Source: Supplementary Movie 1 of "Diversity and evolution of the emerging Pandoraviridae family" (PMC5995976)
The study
The authors isolate three new pandoraviruses, giant viruses that infect Acanthamoeba and whose particles, similar to bacteria in shape and size, are visible by light microscopy. They follow the infection cycle in Acanthamoeba castellanii by light and electron microscopy, and compare the genomes, transcripts and particle proteins of the strains.

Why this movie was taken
It is part of the description of the infection cycle. It shows a live amoeba, 5 h post infection, infected by a pandoravirus at a multiplicity of infection of 1000. The strain is not stated; A. castellanii is the host used in the study. Single greyscale light-microscopy view; no fluorescent marker is mentioned, and the contrast method is not stated. Magnification is given as x1008; there is no scale bar. Playback is 4 times real speed (printed label "speed:x4"); there is no clock, and the frame interval is not given. About half of the file's frames are repeats. The red arrow was added by the authors to point to the event of interest.

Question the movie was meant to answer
What happens to the virus particles and the infected amoeba at this stage of infection?

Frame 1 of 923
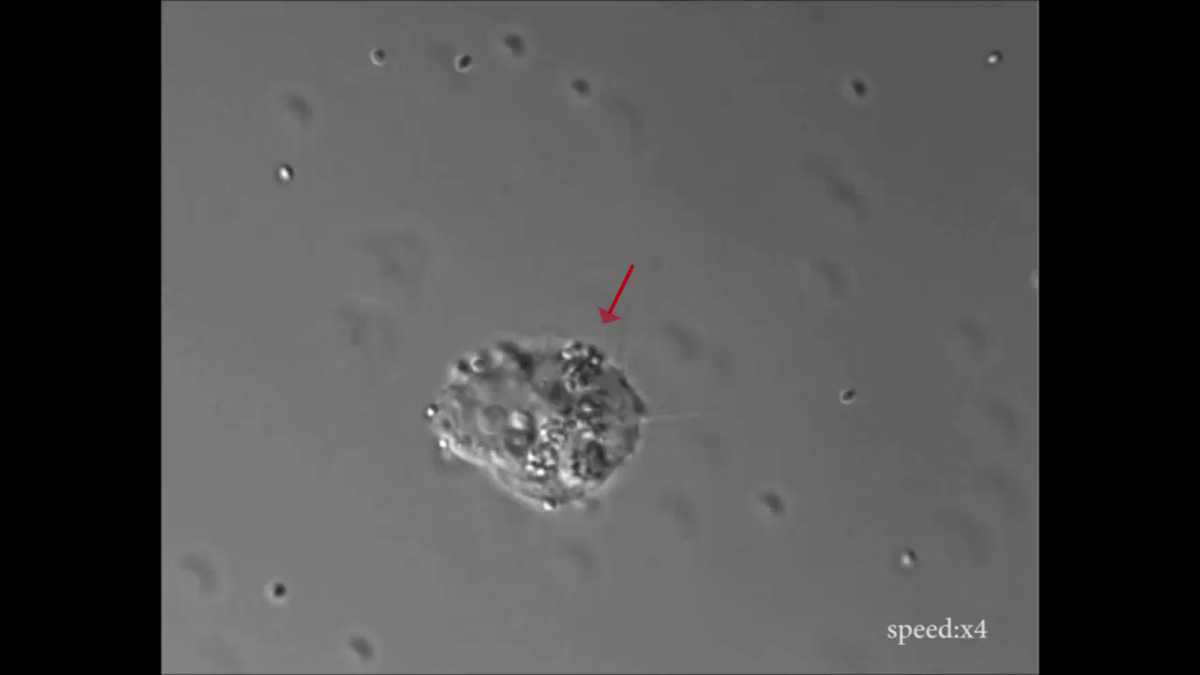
This is a single Acanthamoeba, probably the study's host *A. castellanii*, carrying a heavy pandoravirus load. The amoeba normally crawls on actin-driven pseudopods and spiny acanthopodia and engulfs bacteria into phagosomes. Pandoraviruses exploit that appetite: in other work, their roughly 1 µm ovoid virions are phagocytosed, then fuse their internal membrane with the phagosome through an apical pore. This delivers the genome, the nucleus is remodelled, and new virions assemble in the cytoplasm before leaving by lysis or by exocytosis from vacuoles.

At 5 h post infection the amoeba is still intact, with a continuous surface and a fine acanthopodium-like thread projecting from one side. Several tight clusters of virus-sized grains crowd one half of the cell, probably particles packed in vacuoles. The authors' arrow marks a cluster lying against the plasma membrane, so the movie tests whether that compartment discharges its contents while the cell lives. A smooth round body in the other half could be a vacuole or the nucleus. Similar small bodies lie free in the medium, probably virions.

One frame cannot show whether the clustered grains are progeny or engulfed inoculum; at 1000 particles per cell, and this early, uptake without uncoating is a real alternative.

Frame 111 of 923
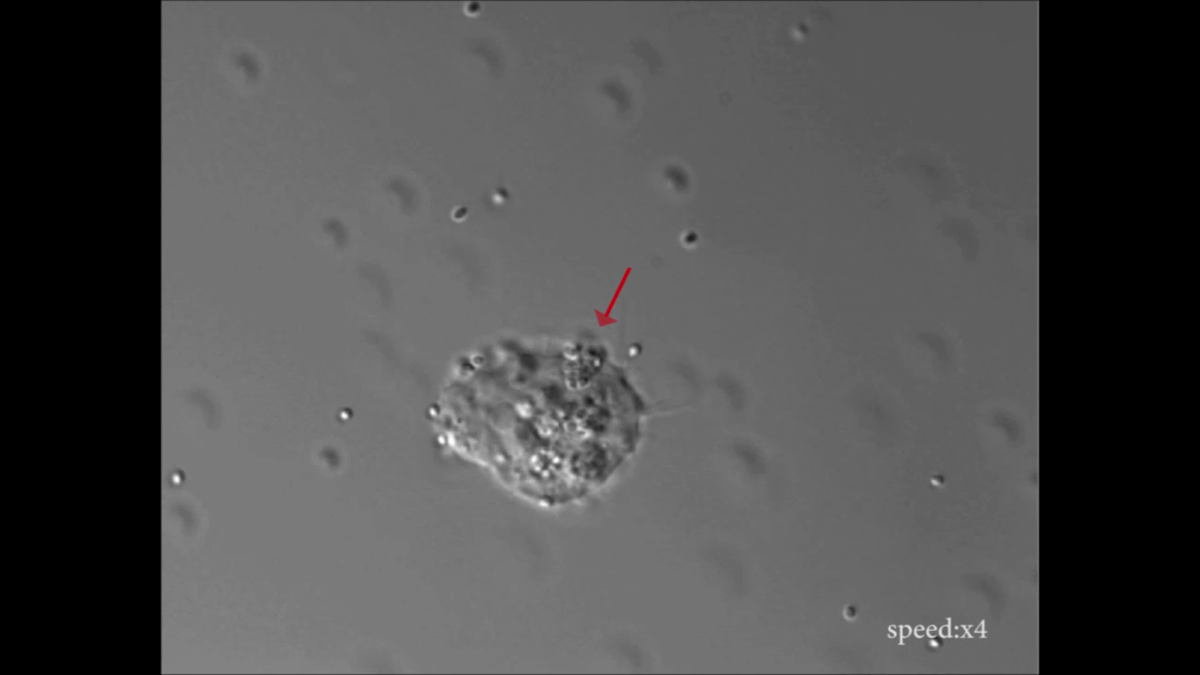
The marked compartment has opened to the outside and lets out one virion while the amoeba stays whole. Around frame 49 a virion pushes up from the outer edge of the cluster, with none approaching through the medium beforehand. It stands just outside the margin, then what is probably the same virion turns and jostles against the cluster's shoulder, and from about frame 91 it pulls free and drifts off along the cell surface. It therefore comes from the cluster and is not a passer-by. This fits a vacuole fused with the plasma membrane, a form of exocytosis. The hesitation before leaving suggests a narrow opening, tight packing or weak adhesion; virions have no motor, so diffusion and flow probably carry it away.

By frame 111 a blurred dark body also caps the cluster, possibly a second virion emerging out of focus. Most of the cluster remains.

Elsewhere the inner clusters shift and rearrange, so the cytoplasm is probably still mobile. The cell outline and thin projection persist, which argues against lysis. Whether these virions are progeny or undigested inoculum remains open.

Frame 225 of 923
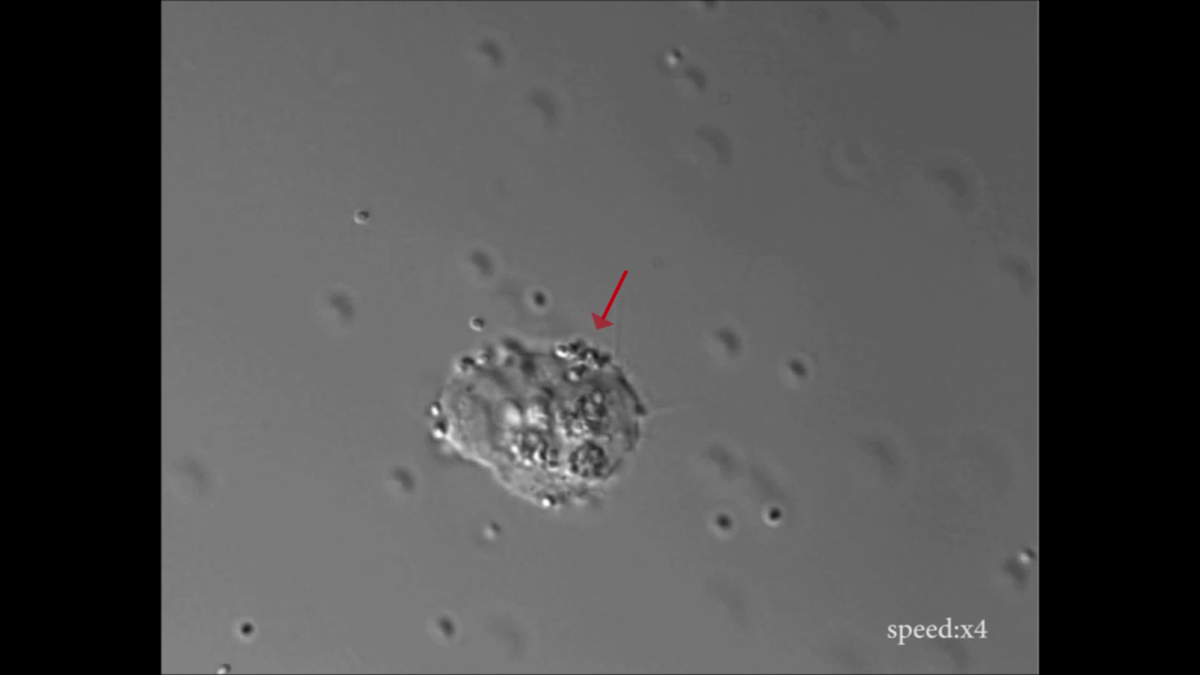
The amoeba is probably moving the marked compartment's contents outward onto its surface, as expected if the vacuole has fused with the plasma membrane and is flattening into it. The virions start as a rounded packet reaching into the cytoplasm. From about frame 125 the inner part shrinks gradually, leaving mostly a shallow row along the cell margin with a few grains beneath. Cortical tension or cytoplasmic pressure could push them out, though a focus shift may exaggerate the flattening.

Release continues slowly. The virion that had left the opening drifts well away from the cell, and the blurred body capping the cluster lifts off its top and stands about three virion lengths away by frame 143, then hovers there and fades. It is probably a second virion escaping out of focus, although one descending from above the focal plane could look the same. The sharper particles now above the neighbouring margin did drift in from the medium. Most virions at the margin linger, perhaps held by adhesion or a remaining membrane pocket.

The deeper clusters remain packed and the cell outline and thin projection persist, so discharge looks local to one compartment rather than lytic. The virions' origin, progeny or inoculum, stays unresolved.

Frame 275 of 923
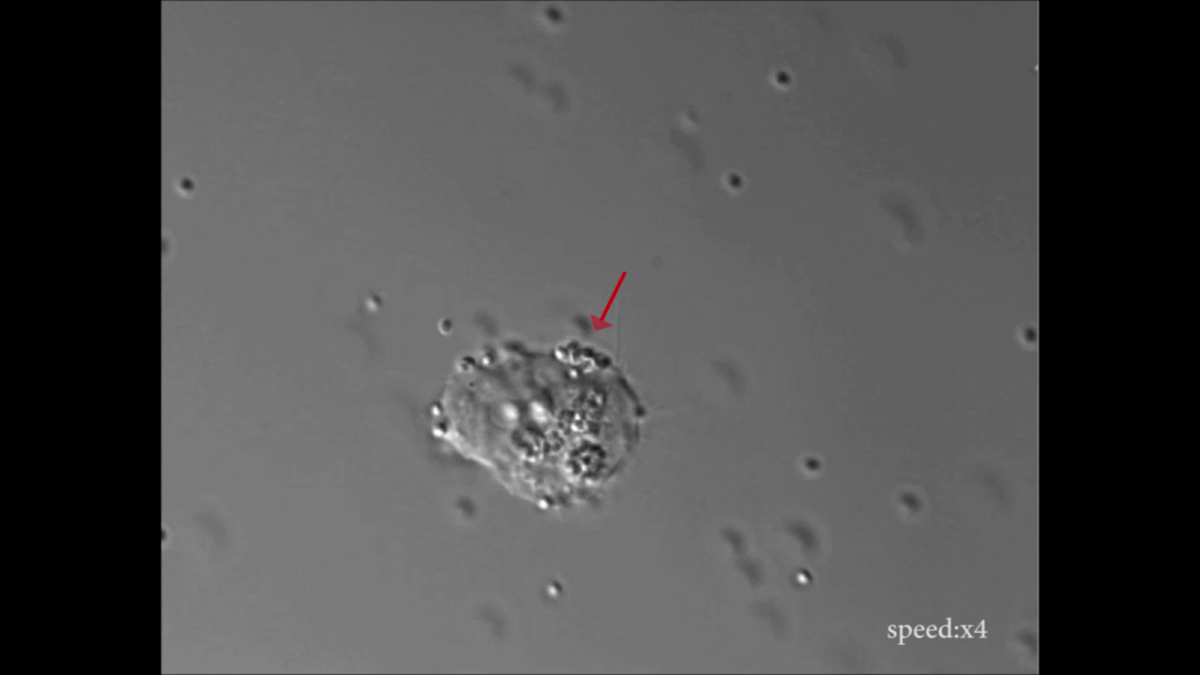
The marked compartment is close to a standstill: the amoeba holds its virions at the cell edge rather than shedding them. The few grains beneath the row thin to about one, which weakly supports continued flattening into the surface, although a slight focus change could do the same. I see no virion leave. The blurred particle now just outside the row drifted in through the medium.

Free virions wander over this interval, while those in the row and others along the cell margin barely move. Something therefore restrains them, probably adhesion to the plasma membrane or a remaining pocket of vacuole membrane. If the vacuole has opened, fusion alone has not freed its cargo.

Deeper in, two clusters loosen and regroup while the rounder one stays compact, consistent with particles jostling inside separate vacuoles and a still-fluid cytoplasm. The amoeba neither crawls nor lyses, and its thin projection persists.

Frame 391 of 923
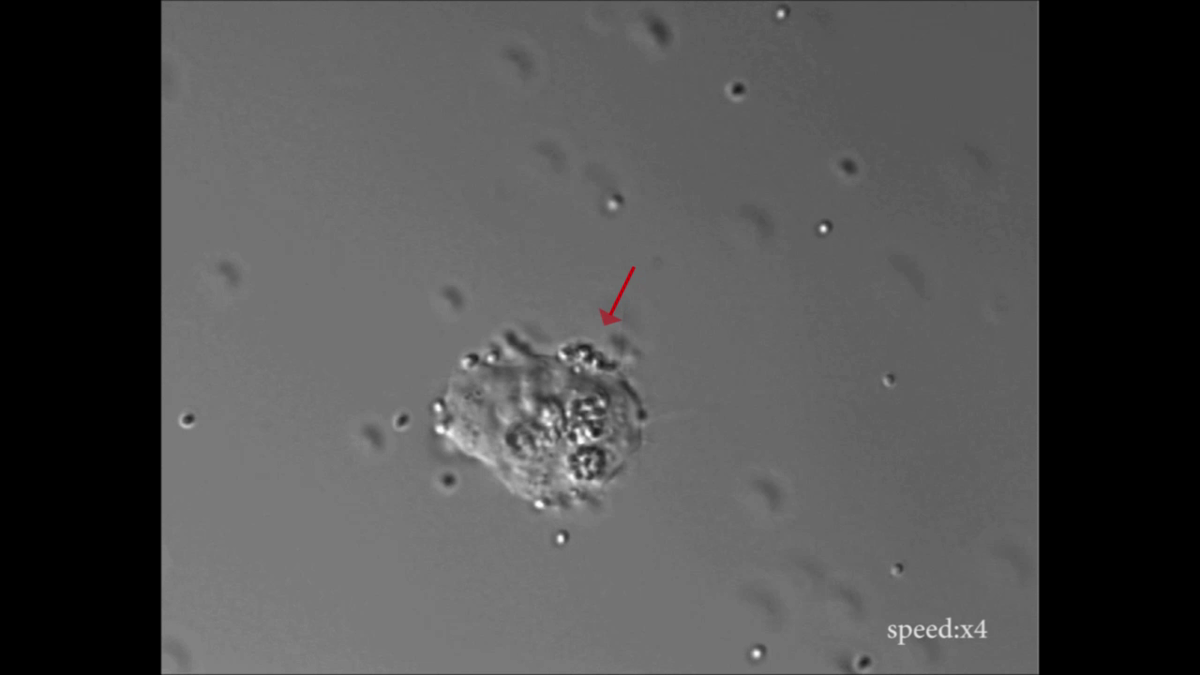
The amoeba still holds most of the marked virions at its surface, but one works loose. The packet now sits almost wholly outside the cell contour, and the last grain beneath it has dimmed without disappearing, which fits a vacuole that has nearly everted. With so few grains involved, though, a focus change could look the same.

Near frame 343 a virion becomes distinct at the clump's shoulder, where no free particle had been waiting. It hovers there, blurs, sharpens again and by about frame 389 stands roughly two virion lengths farther out. That is probably another escape from the packet, slow and hesitant as if adhesion or a membrane pocket had to let go. A different virion, which was already in the medium, swings past the clump at the same time and is not evidence of release. Another free virion drifts up to the opposite margin, touches it and moves off again, so contact alone does not guarantee capture.

Within the cell, the loose clusters gather into rounder groups and the smooth vacuole-like bodies shift among them, while the compact cluster keeps its shape. This suggests separate membrane-bound compartments moving in a mobile cytoplasm. The outline stays intact, with no sign of lysis.

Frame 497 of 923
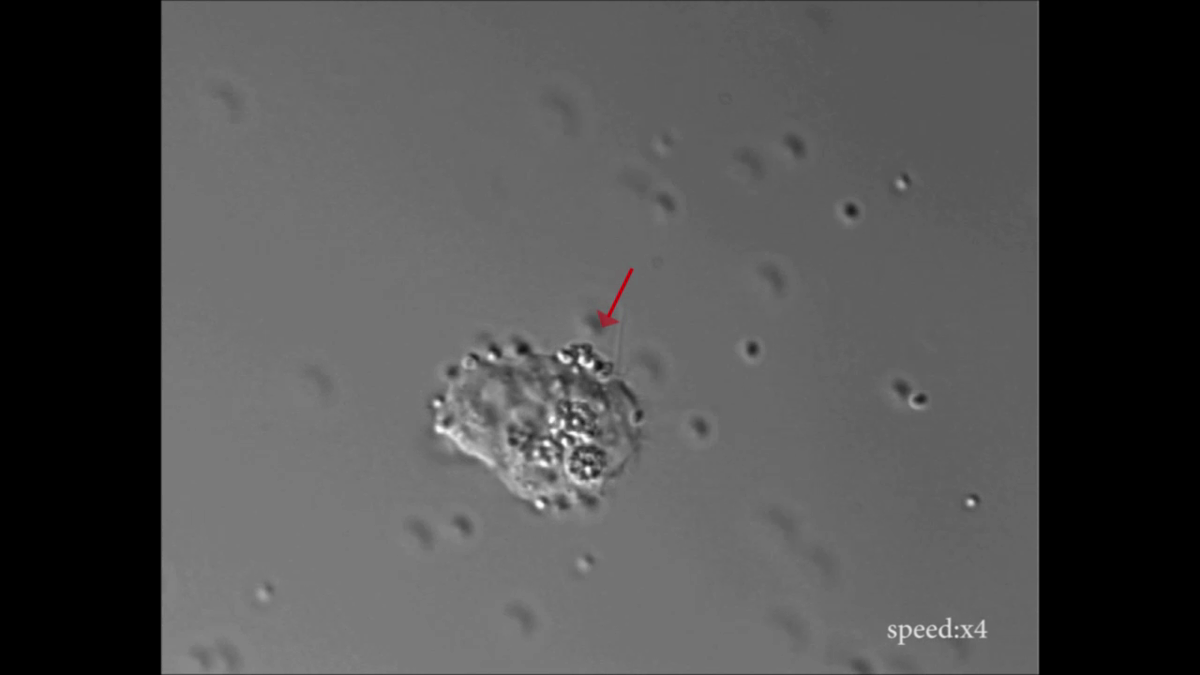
The amoeba keeps most of the marked virions clumped on its surface while single ones hover beside or move away from the clump, so discharge is slow, not finished. The virion that had come loose stays just off the clump, then blurs and fades by about frame 421. From about frame 467 a virion is distinct again at the same shoulder, and between frames 479 and 497 it moves out by about two virion lengths. It may be a further escape or the earlier virion returning and leaving again; the blur between the two sightings prevents a count. The rest of the clump tightens slightly and stands proud of the cell contour. Another virion hovers beside the neighbouring margin and drifts off; it came past from the medium, so I would not count it as a release.

At the opposite end of the same margin, a free virion drifts in from the medium and stays against the surface through the end of the interval. That supports adhesion and suggests that at least some of the virions lining the cell came from outside.

Deeper in, the looser clusters shift together and crowd against the compact one, which stays round. They could be fusing or merely overlapping in depth. None reaches the membrane, and the cell remains intact.

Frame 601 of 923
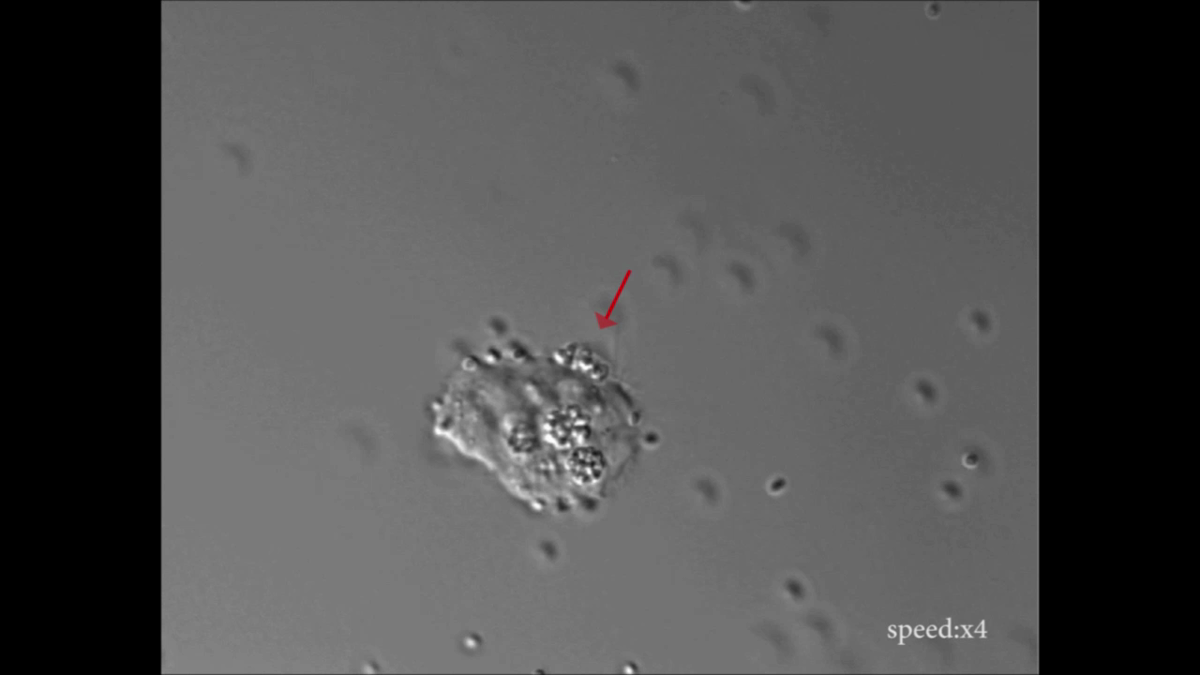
The amoeba is still sorting its internal virions into discrete compartments, while most of the marked clump stays attached at the surface. The irregular central cluster rounds into a rosette, distinct from the compact cluster and the smaller one beside it, which argues against wholesale fusion. The looser grains between them fade, either joining the rosette or moving out of focus. Rounding is what a tensed vacuole membrane would produce, though the membrane itself is not resolved.

The virion beside the marked clump hovers out of focus and returns against the clump's top by about frame 537. Between frames 551 and 557 a virion moves off again from the same place and blurs away. One virion may be touching and leaving repeatedly, or two may have gone in succession; in either case the hold on individual virions is weak and reversible. The others jostle but stay together in a compact, rounded outline, so a remaining membrane pocket is as plausible as adhesion.

A free virion approaches the margin beyond the clump, touches it, moves off slightly and returns. It came from the medium, so it reflects drift with weak or intermittent attachment, not release. No inner compartment opens, and the cell remains intact.

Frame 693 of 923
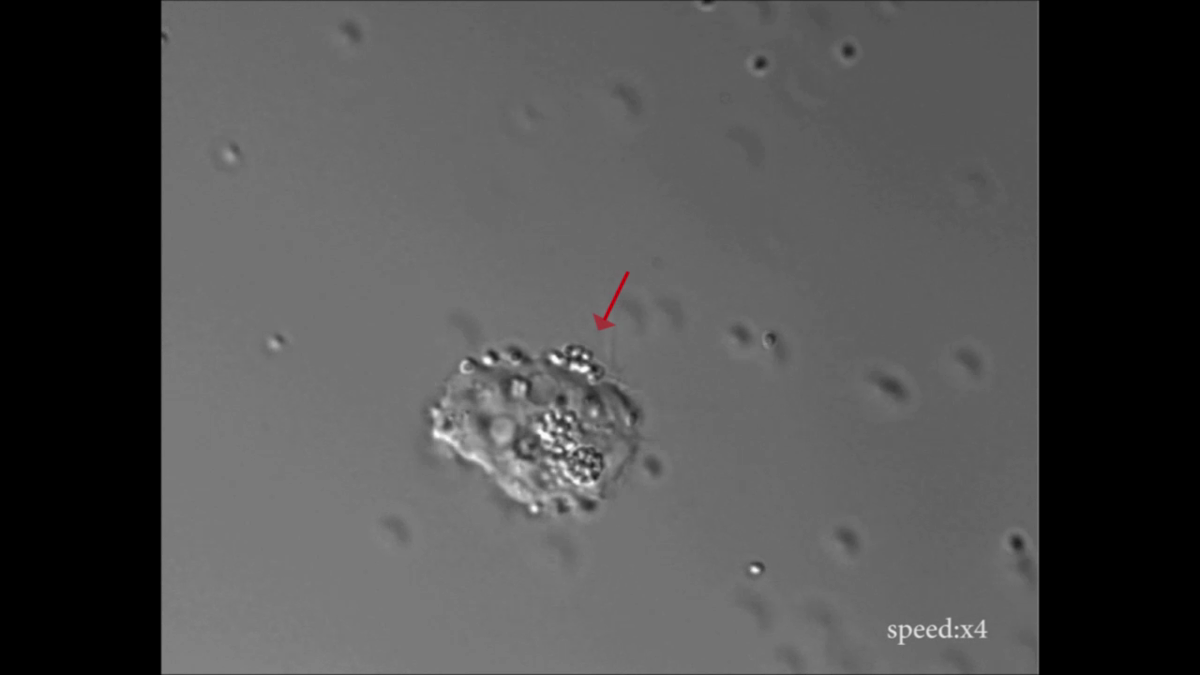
The amoeba keeps remodelling its interior while the marked virions stay on its surface. The central rosette, round at first, loosens and stretches toward the compact cluster until its lower grains seem to run into it. I therefore gave the earlier rounding too much weight as a sign of a tensed vacuole membrane: this compartment is deformable, or its virions are only loosely enclosed. Whether the two compartments are joining or merely overlap in depth is unclear. The compact cluster keeps its shape, consistent with tighter packing or a separate membrane.

The smaller cluster loses its grainy texture as a smooth, vacuole-like body becomes distinct beside it. With no virions seen leaving, cytoplasmic movement through the focal plane is likelier than emptying.

The marked clump shifts and looks slightly less compact, but I see no clear departure; adhesion or a residual pocket still explains its retention. A virion beyond it, probably the one noted before, returns to the margin and moves off again, supporting weak, reversible contact. The outline holds, without lysis.

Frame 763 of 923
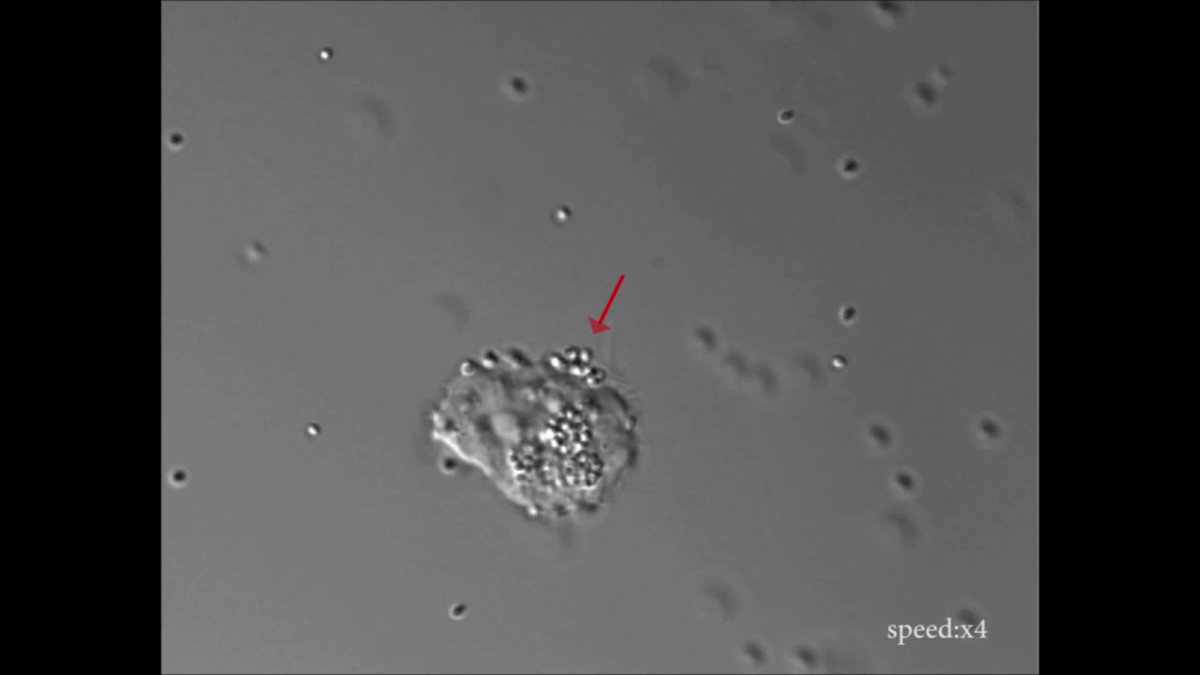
The amoeba still keeps its internal virions in at least three groups, and their contents move without discharging. The central cluster, which had stretched toward the compact one, draws back into a rounded rosette with a clearer gap between them. This weakens the idea that they were joining: overlap in depth or brief contact between deformable vacuoles fits better. The smaller cluster regains its grains, supporting the view that it had left the focal plane rather than emptied. The compact cluster now looks looser, so its packing is not fixed either; rotation or a focus shift could contribute.

A free virion drifts in to the side margin, touches it and appears to stay as a blurred body against the surface, another sign that some surface virions come from outside. The marked clump persists. One virion at its edge stands slightly more apart but remains at the membrane, and the particle passing farther out came from the medium. The cell remains intact, so neither lysis nor a second discharge is visible.

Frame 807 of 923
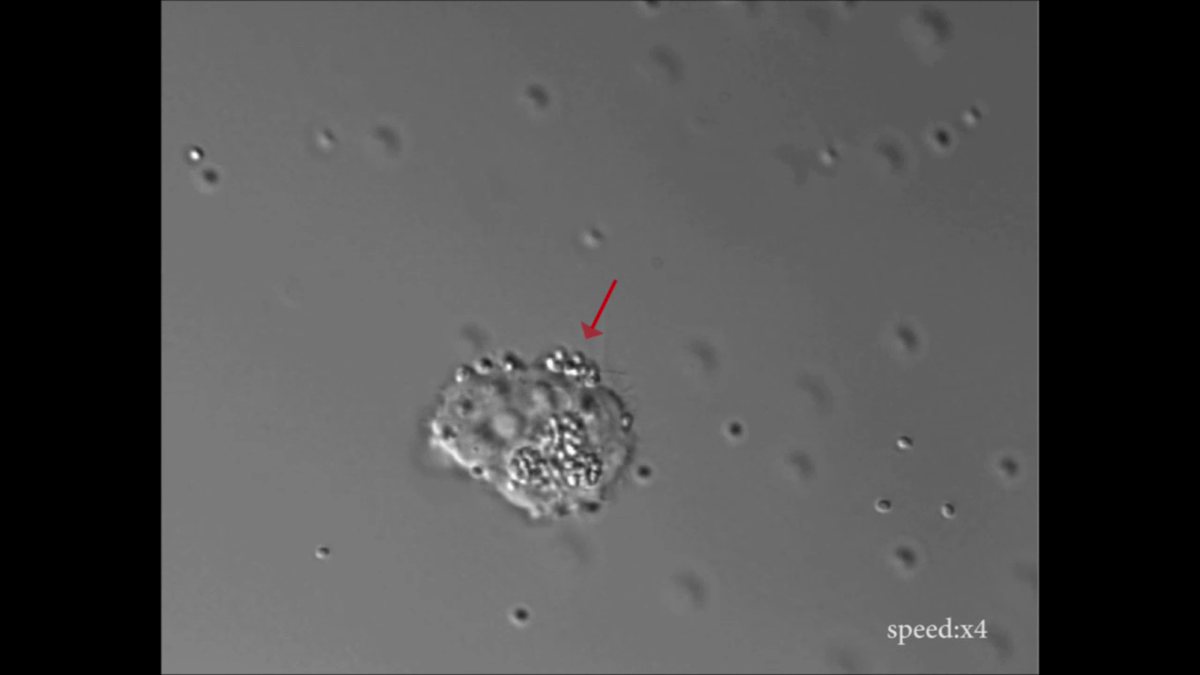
The amoeba again separates its internal virions and then lets the groups crowd together. Midway, all three clusters are round and distinct, each like a packed rosette, which supports separate membrane-bound vacuoles. The central group then narrows and stretches back toward the looser one beneath it. Because this stretching has now come and gone twice, it looks like reversible deformation or tumbling of virions within a mobile cytoplasm, not progressive fusion, although overlap in depth could still contribute.

At the surface, capture and escape both occur. A free virion hovering by the concave margin moves in and ends against the membrane. On the opposite side, the blurred body I thought had stayed now stands clear of the cell, so that attachment was only temporary. Its departure is not exocytosis, since it apparently arrived from the medium.

The marked clump settles slightly flatter along the margin but loses no virion I can follow. The cell remains intact, and no inner cluster reaches the surface.

